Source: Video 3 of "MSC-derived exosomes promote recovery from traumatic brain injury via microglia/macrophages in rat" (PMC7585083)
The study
The authors prepare exosomes (small extracellular vesicles) from human adipose mesenchymal stem cells, give them to rats with a weight-drop traumatic brain injury, and test their effects on recovery and inflammation and where they go in the brain and in cultured neural cells.

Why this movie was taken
It is one of five videos of exosomes added to a mixed neural culture. Cortical neurons isolated from adult male Sprague-Dawley rats were cultured for 14-20 days, until glial cells appeared, giving neurons, astrocytes, microglia/macrophages and oligodendrocytes together. Exosomes labelled with the red membrane dye CM-DiI were added and the culture was imaged live on a Cytation 5 reader. Grey is the transmitted-light image; red is DiI. Single panel; the printed clock runs from 0:00:00 to 24:00:00. There are 22 frames; the interval is not stated. Scale bar 300 µm. White and yellow circles mark chosen cells; the available text does not say which cell type each colour marks.

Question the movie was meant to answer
Over 24 h, does DiI signal become associated with cells, which ones, and when?

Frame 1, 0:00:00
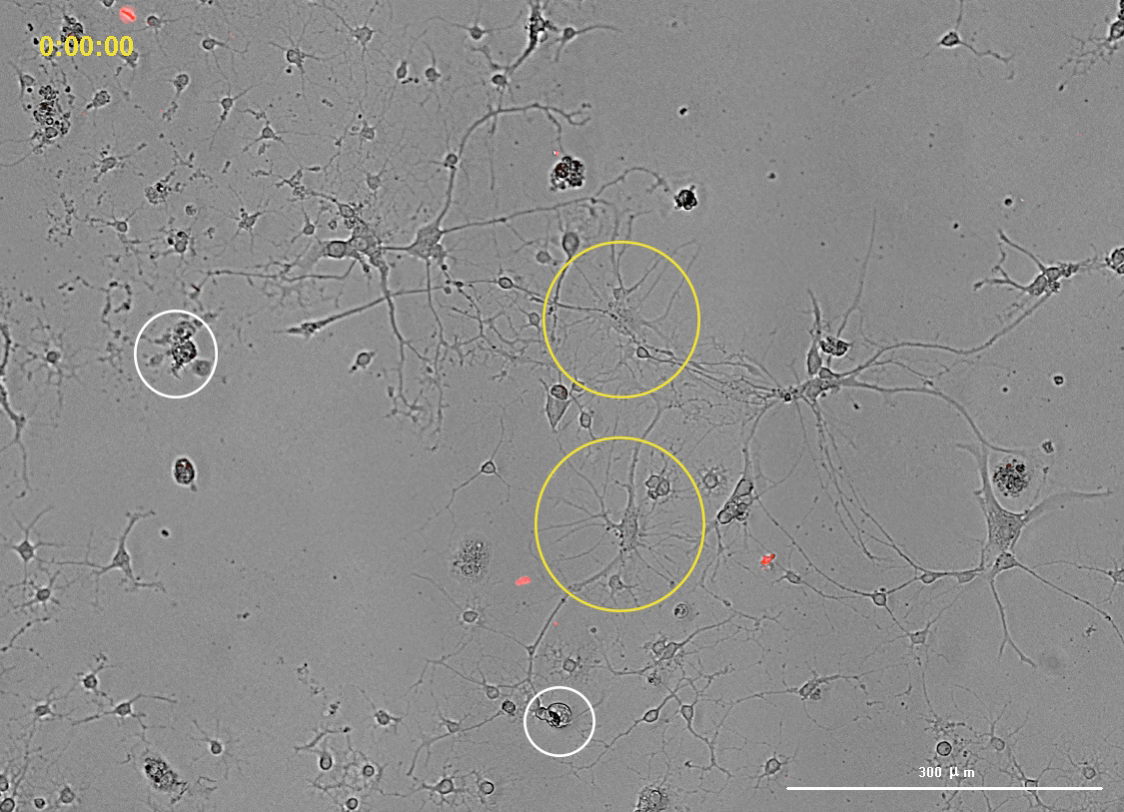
This mixed brain culture combines neurons, which send long branched processes into a sparse network, with the glia that have grown up among them: astrocytes, oligodendrocytes and microglia/macrophages. These cells handle extracellular material differently, but other work does not agree on who takes up most. In separate cultures, microglia took up DiI-stained brain vesicles faster than astrocytes, both through actin-dependent phagocytosis or macropinocytosis (PMC10313565); in one mixed culture, labelled tumour vesicles associated clearly with astrocytes and neurons and little with microglia (PMC12866435). The experiment asks which cells acquire CM-DiI from the added stem-cell exosomes, and when. DiI reports the labelled membrane lipid, not the exosome's cargo, and single exosomes are too small to resolve.

At time zero almost no cell carries label. The two yellow-circled areas hold cells with many fine radiating processes, probably neurons or process-bearing glia, and both lack visible DiI. The white-circled cells are compact, granular or vacuolated, which suits phagocytes but also dying cells, and they too show no clear signal. The brightest DiI sits in a few patches roughly 10 µm across, mostly away from cell bodies, so these are probably clumped vesicles or dye aggregates. Faint specks over several dark, granular rounded bodies could be very early binding or autofluorescence; only their later change can tell.

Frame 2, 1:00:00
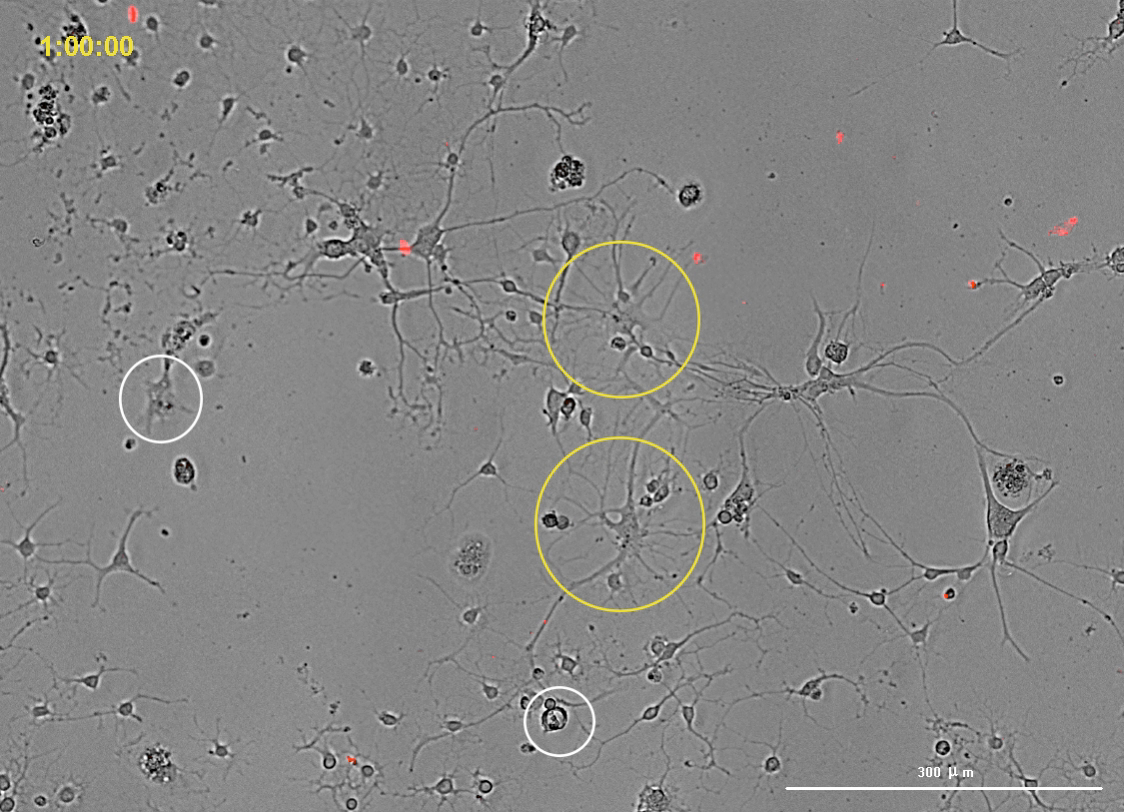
The cells rearranged within this hour, but none of the circled cells shows clear DiI uptake. Beside the granular cluster that was circled before, the white circle now follows a flattened cell with short processes, about 45 µm away. If it is the same cell, it has crawled out and spread, which would suit a microglial cell or macrophage better than a dying cell; one interval cannot confirm its identity. The other white-circled cell has become rounder, with a clearer rim.

One long process near the large neuronal bodies has drawn its thickened end back by roughly 80 µm, probably by cytoskeletal contraction after losing adhesion, although a migrating bipolar cell could look similar.

The earlier DiI patches between cells have gone, and new ones lie beside a neurite joining two cell bodies and near a few other cells. Clumps drifting and settling would explain this turnover; contact alone does not show internalization.

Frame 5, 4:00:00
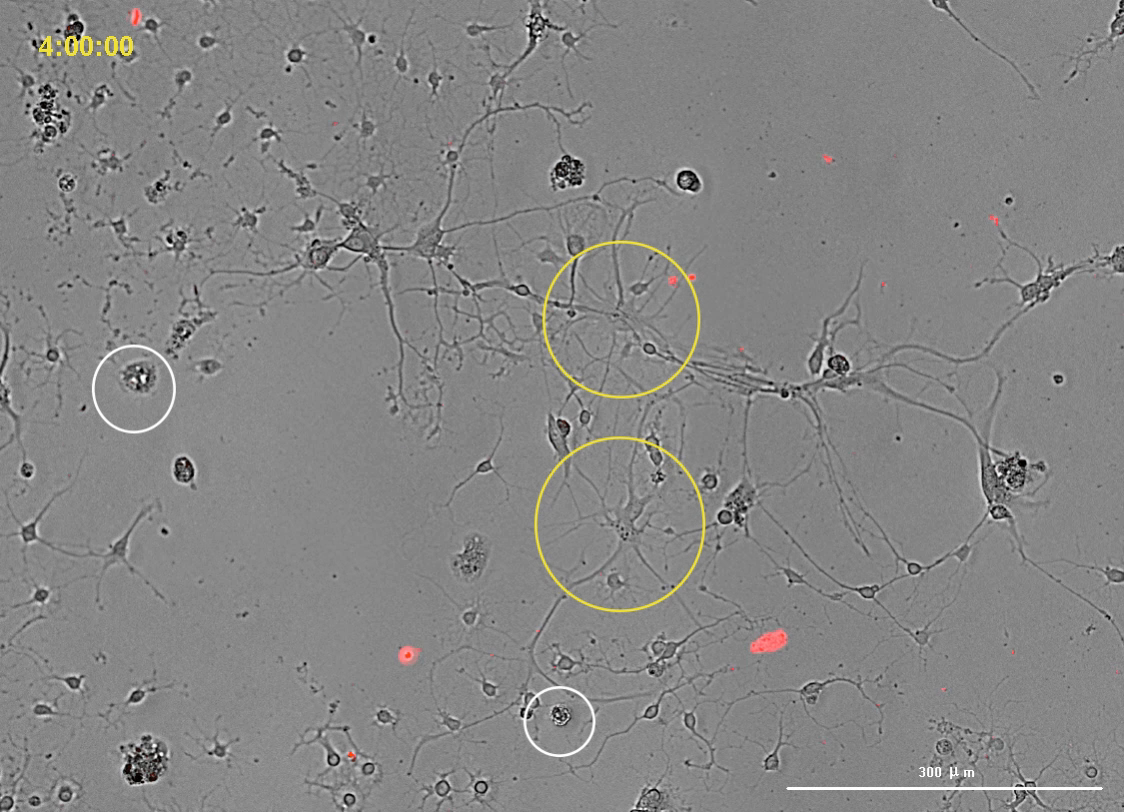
Over these three hours the suspected phagocytes behave like live, motile cells while the circled ones still carry no clear DiI. The left white-circled cell changes from flattened and branched to granular, then to a rounder body with refractile vacuoles by 4 h, shifting some 30 µm; a faint speck over it at 3 h does not last. Such remodelling suits a microglial cell or macrophage, though late rounding could also be stress. The lower one stays compact until 3 h, then becomes smaller and granular. A larger, uncircled granular body lower in the culture is the first to gain signal: faint specks spread over more of it by 4 h.

Within the yellow circles the radiating arbors largely hold their place while small rounded cells leave or crawl past, so the arbors probably belong to anchored neurons or glia. At the upper arbor, a DiI patch near the tips of the outer processes at 1 h has moved about 32 µm inward among them by 4 h, when a second patch follows. That steady direction is more than passive tethering; the processes may be drawing surface-bound material inward.

The label beside the neurite was gone by 2 h, so that contact was transient. A mottled DiI mass about 35 µm long appears by 3 h and turns by 4 h, when a smaller one appears elsewhere; both are probably settled aggregates, though a loaded cell cannot be excluded.

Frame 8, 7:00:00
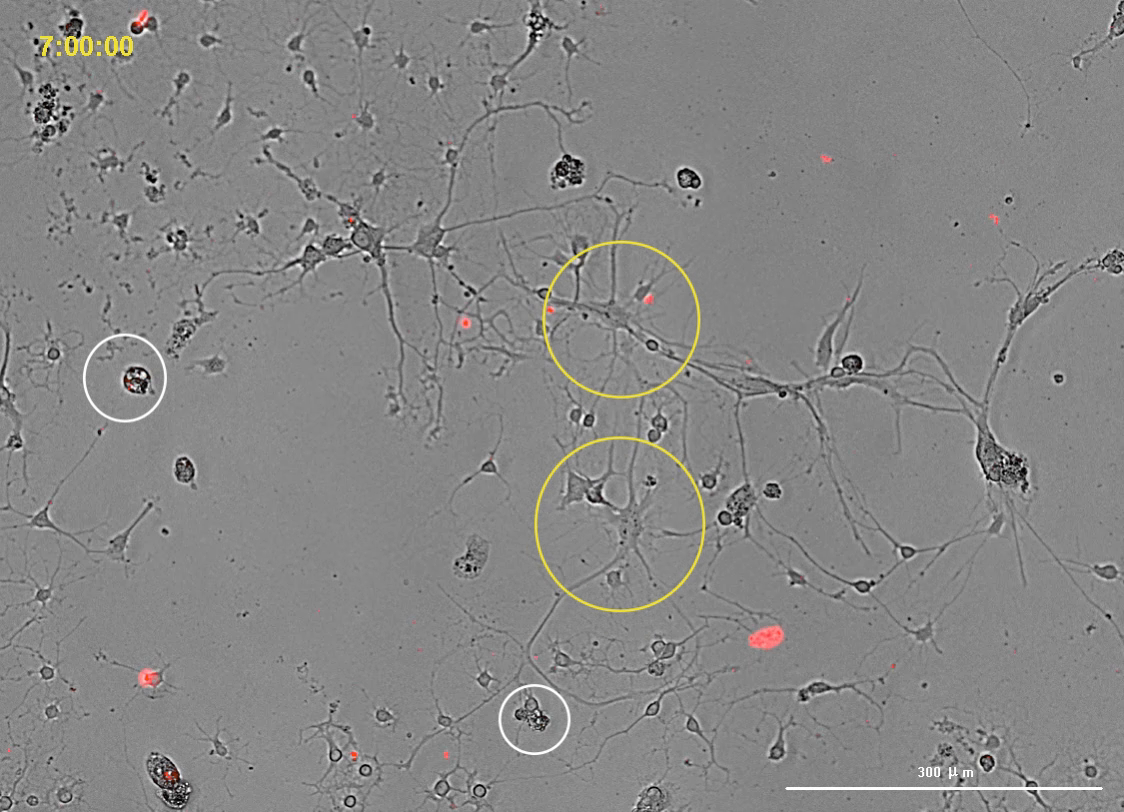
The suspected phagocytes now accumulate DiI, the first likely uptake by a circled cell. The left white-circled cell shows no clear label at 5 h, several specks within its granular body at 6 h and deposits by 7 h as it becomes smaller and denser. The large uncircled granular body goes on gaining signal while compacting into a smoother oval. Progressive signal inside the cell outlines favours engulfment and storage in endosomes or lysosomes over autofluorescence, although dying cells can also bind dye. The lower white-circled group gathers more small bodies without clear DiI.

Process-bearing cells differ. A blurred clump sits over one small cell from 5 h, suggesting surface contact, and at 7 h a speck appears on a process close to a bipolar, neuron-like cell. In the upper yellow circle, the patch follows a fine process inward for another 29 µm, coming to rest beside a small cell body. A small crawling carrier is not evident, so retrograde flow of the process surface is likelier; actin flow carries bound virus particles inward along protrusions of cultured cells this way (PMC2518865).

The lower arbor remains unlabelled as a flattened cell crawls in beside it from above. A small, dark rounded cell travels in contact with it; its faint specks were already there at time zero, so they may be autofluorescence.

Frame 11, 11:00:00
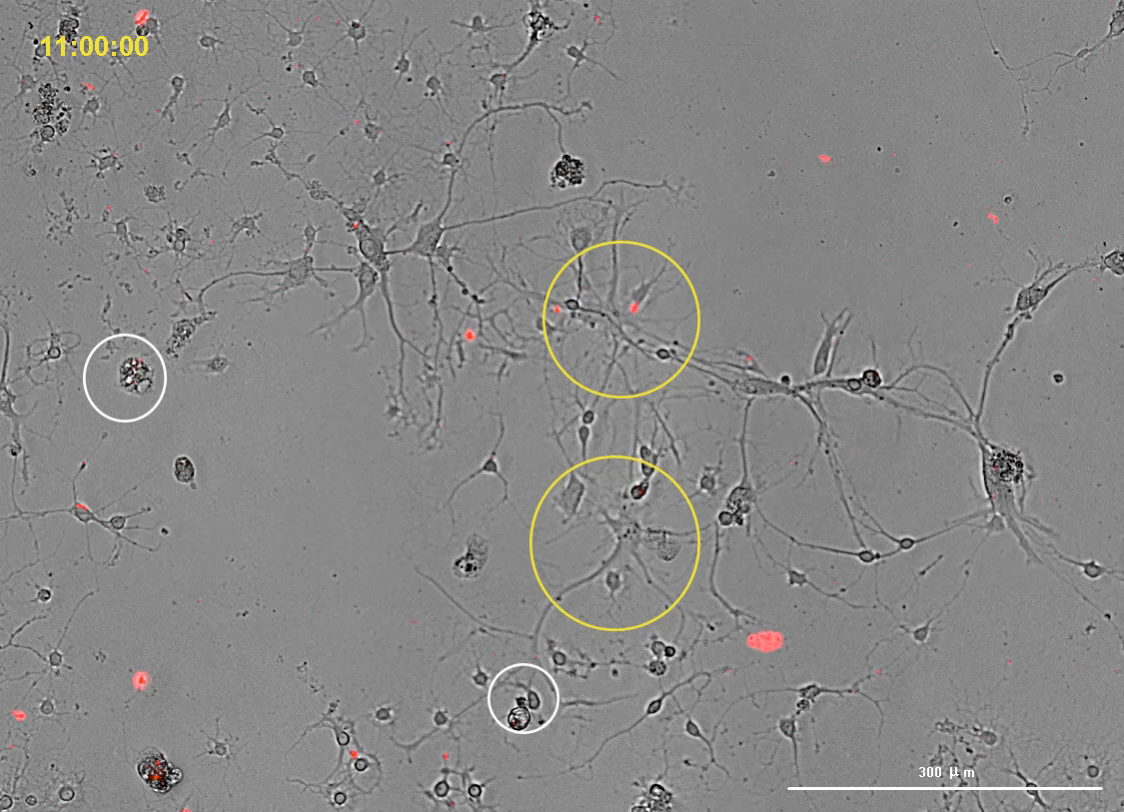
DiI now builds up in more cells, both suspected phagocytes and one neuron-like cell. In the lower white circle, a granular cell shows signal within its outline by 8 h, then becomes round and vacuolated with DiI near its edge by 11 h. The large uncircled body gains most, clearly so by 8 h. The left one keeps its label without an obvious increase as it becomes dense at 10 h and spreads by 11 h. That recovery argues against simple dye binding by a dying cell and suits a living phagocyte sorting DiI membrane into endosomes or lysosomes.

The bipolar, neuron-like cell first carries a speck on its body at 8 h, then a distinct deposit by 10 h that spreads along its upper edge by 11 h. Uptake or firm surface binding would both fit, so process-bearing cells are not merely late bystanders.

Inside the lower yellow circle, a small dark cell carries clear DiI by 10 h, probably the one that came in with the flattened cell and was only faintly speckled until 8 h. It has left that partner and shifts along the arbor by 11 h, while the arbor stays unlabelled. The upper patch creeps about 15 µm farther and stays beside the small process-bearing cell.

The cell under the blurred clump rounds up at 10 h and is gone by 11 h, leaving the clump in place; the clump is therefore stuck to the substrate, and the cell probably died or detached.

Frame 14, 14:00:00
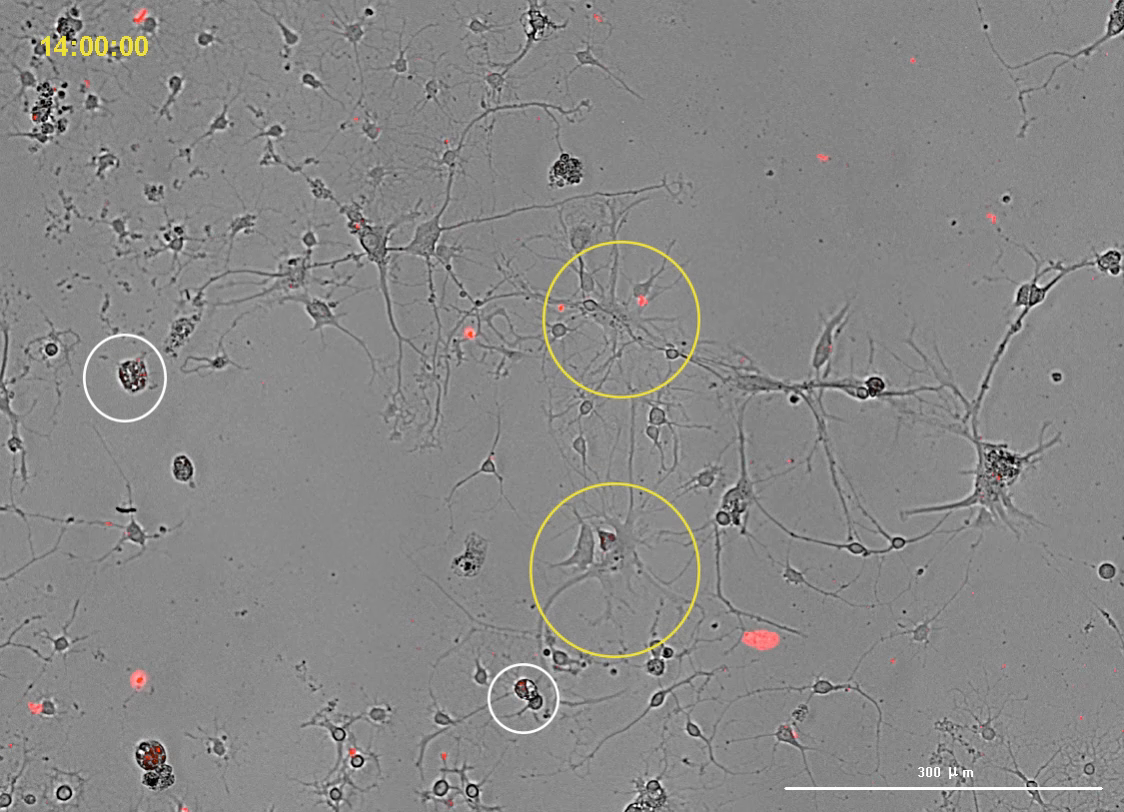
The suspected phagocytes keep concentrating DiI membrane, and one labelled cell moves onto the radiating cell in the lower yellow circle. That small DiI-bearing cell is round and compact beside the arbor's centre at 12 and 13 h, then becomes angular and overlaps the cell body by 14 h, with a clear halo around it. It may be a phagocyte spreading on an astrocyte-like cell, or a labelled dying cell being engulfed. Either way, the DiI stays within the small cell, so the arbor has not clearly taken any up.

In the lower white circle, the vacuolated cell moves past its neighbour between 12 and 13 h while its label persists and forms a denser deposit by 14 h, probably in merging endosomes or lysosomes. The left one condenses at 12 h, spreads at 13 h and condenses again with label retained. The large uncircled body resolves into a smooth, labelled round cell and a dark granular, mostly unlabelled part.

The neuron-like cell's deposit covers much of its body at 12 h. At 13 h a cell body about 55 µm away, probably the same cell after moving, has the label strung out along its process, and at 14 h a shorter piece remains there with specks at the soma. Label that changes shape along a cell's own process and stays with it suits membrane binding or uptake better than loose contact.

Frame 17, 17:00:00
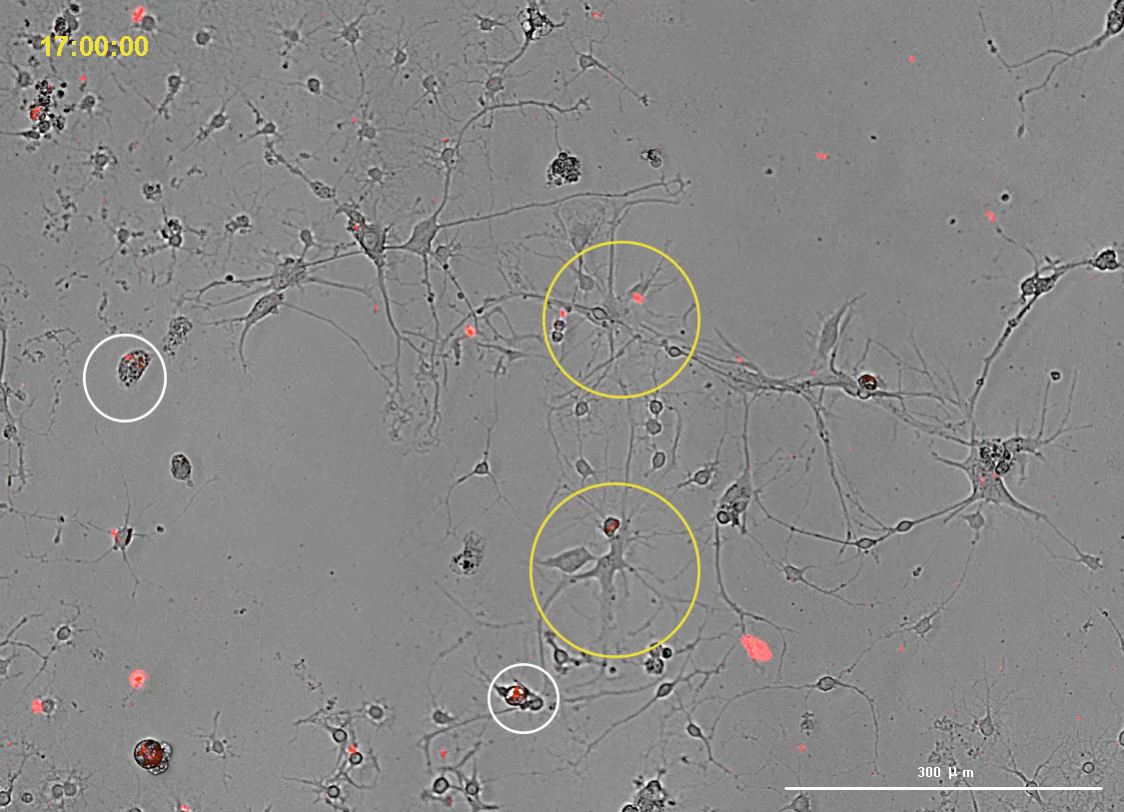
The suspected phagocytes keep storing DiI membrane, and the labelled cell on the lower radiating arbor proves to be a visitor. That small cell rounds up and shifts about 13 µm off the arbor's centre by 17 h, keeping its label, while the now distinct star-shaped body beneath shows none; this weakens the engulfment alternative.

The lower white-circled cell flattens at 15 h, then holds a bright, compact deposit by 17 h, probably in merged endosomes or lysosomes. The left one elongates with label toward one end. The large uncircled body draws its granular part against the labelled cell, perhaps wrapping or ingesting debris. A rounded cell on a process bundle also gains DiI, clearest at 17 h.

Stationary material gains label too. A pile of dark granular bodies at the culture's edge, nearly unlabelled at 13 h, carries bright DiI from 16 h, so debris or dying cells can collect it, by binding or by a settling aggregate, without visible phagocyte movement.

The neuron-like cell pulls its label back into a deposit at its soma by 16–17 h. A broad process-bearing cell under a granular cluster keeps a few shifting specks, possible modest uptake. At 17 h a fresh DiI patch touches the tip of a long process from a large neuron-like cell.

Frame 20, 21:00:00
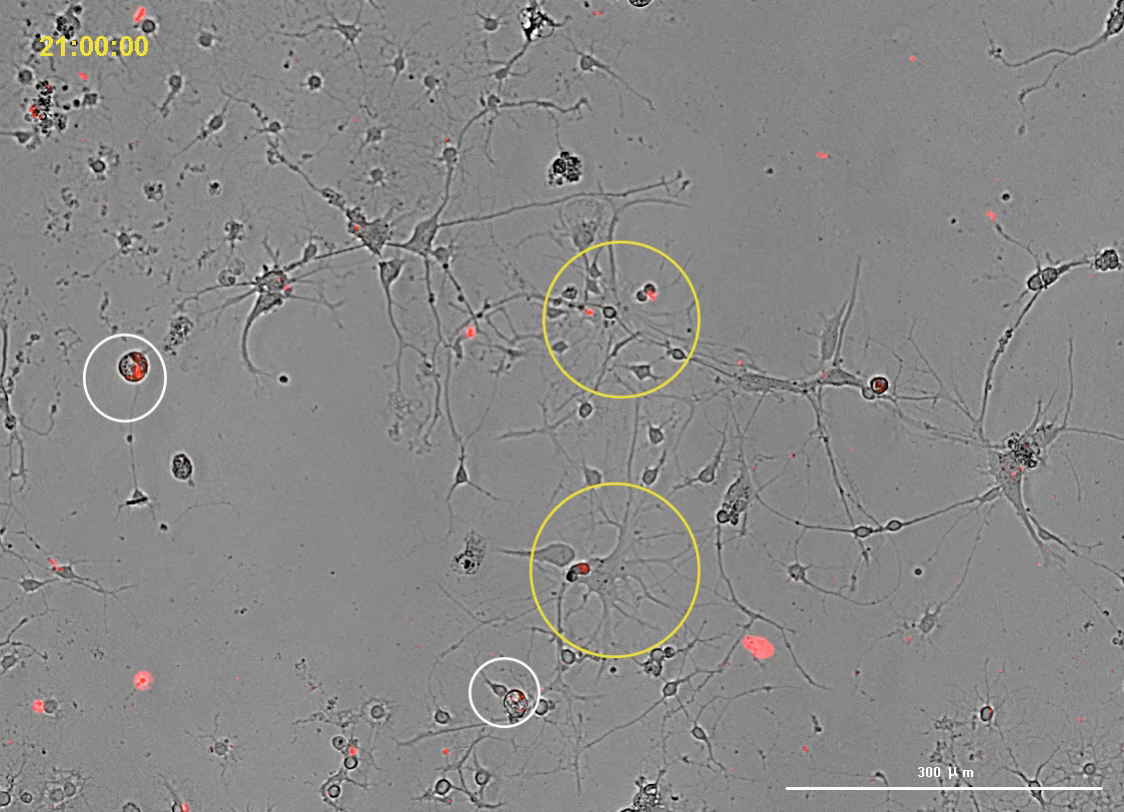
A large neuron-like cell now draws DiI inward along one of its processes, while the suspected phagocytes go on filling. The patch at its process tip at 17 h lies about 48 µm farther in along the process at 18 h, and at the cell body, beside other specks, by 20 h, some 85 µm in all. At an average of at least 0.8 µm/min this could be surface carriage by actin flow or slow transport of an endosome; hourly frames cannot separate them. The specks then persist, suggesting uptake or firm binding.

The left white-circled cell holds scattered label at 18 h, spreads at 20 h, and rounds up by 21 h with bright deposits across much of one side. The lower one keeps its label around refractile vacuoles, probably in endosomes or lysosomes, though vacuolation could also mean overload or stress. The rounded cell on the process bundle retains a strong internal store.

The labelled visitor on the lower arbor travels about 75 µm between 18 and 20 h, back to the flattened cell beside the star-shaped one. The star-shaped body flattens and stays essentially unlabelled, so carriage by a motile phagocyte remains likelier than transfer.

In the upper circle one patch creeps inward, roughly 25 µm, and another sits against small rounded cells by 21 h. The large uncircled labelled cell vanishes between 17 and 18 h, through detachment, migration or death.

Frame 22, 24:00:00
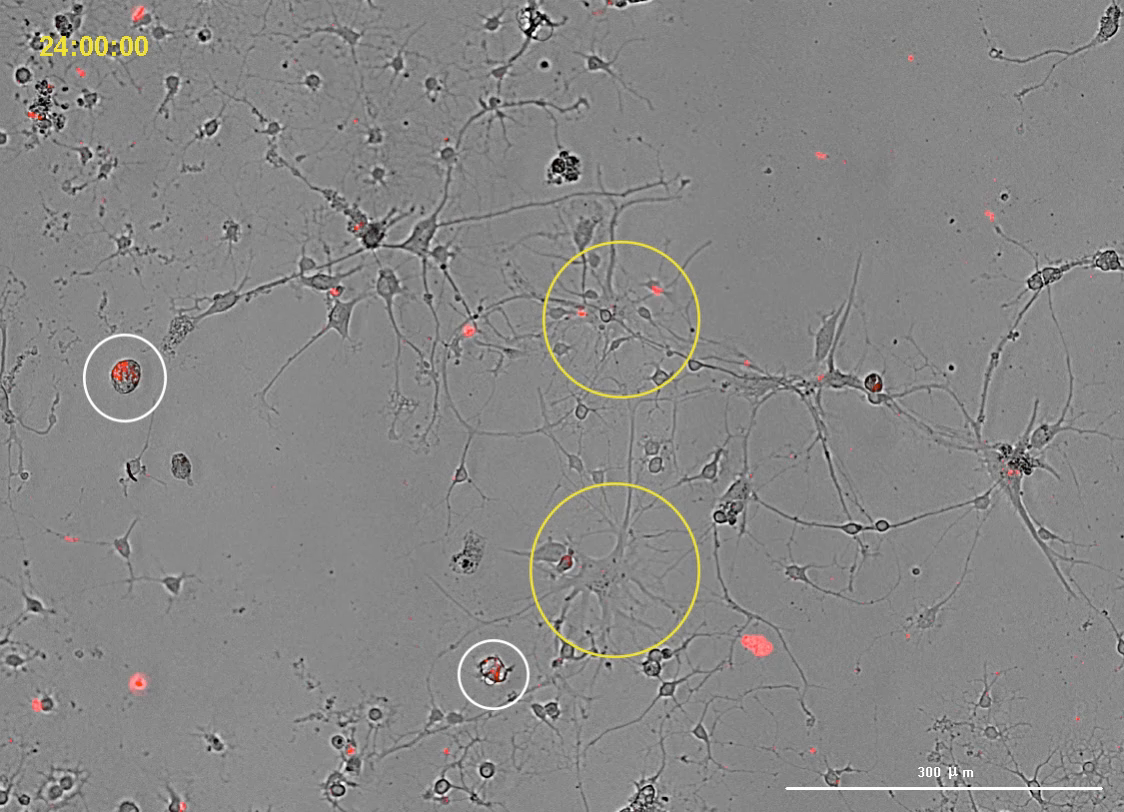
The suspected phagocytes end the day as the largest DiI stores, still moving. The left white-circled cell redistributes its deposits across one half as it becomes oval, and its label is still rising, so uptake has not visibly levelled off. The lower one leaves its neighbour after 22 h, shifts about 30 µm and becomes ragged-edged around a bright store. Ruffling would suit an active phagocyte; blebbing would mean stress.

In the lower yellow circle, the labelled visitor presses against the flattened cell by 22 h and overlaps its body by 24 h. The star-shaped cell stays flattened, and a few faint specks near its centre could be slight uptake or left-behind material. In the upper circle, small rounded cells leave by 22 h but their patch remains by a process-bearing cell.

The neuron-like cluster that drew DiI inward rearranges, and its specks move with it by roughly 45 µm, favouring attachment or uptake over chance overlap. The bipolar neuron-like cell's label lies along its process at 24 h, with a few specks over the soma.

Over 24 h, compact motile cells acquire label from about 4–8 h and hold the most. A few process-bearing cells acquire it too, one from 7–8 h, but most show sparse signal. Confirming identity and internalization would need cell markers and optical sections.

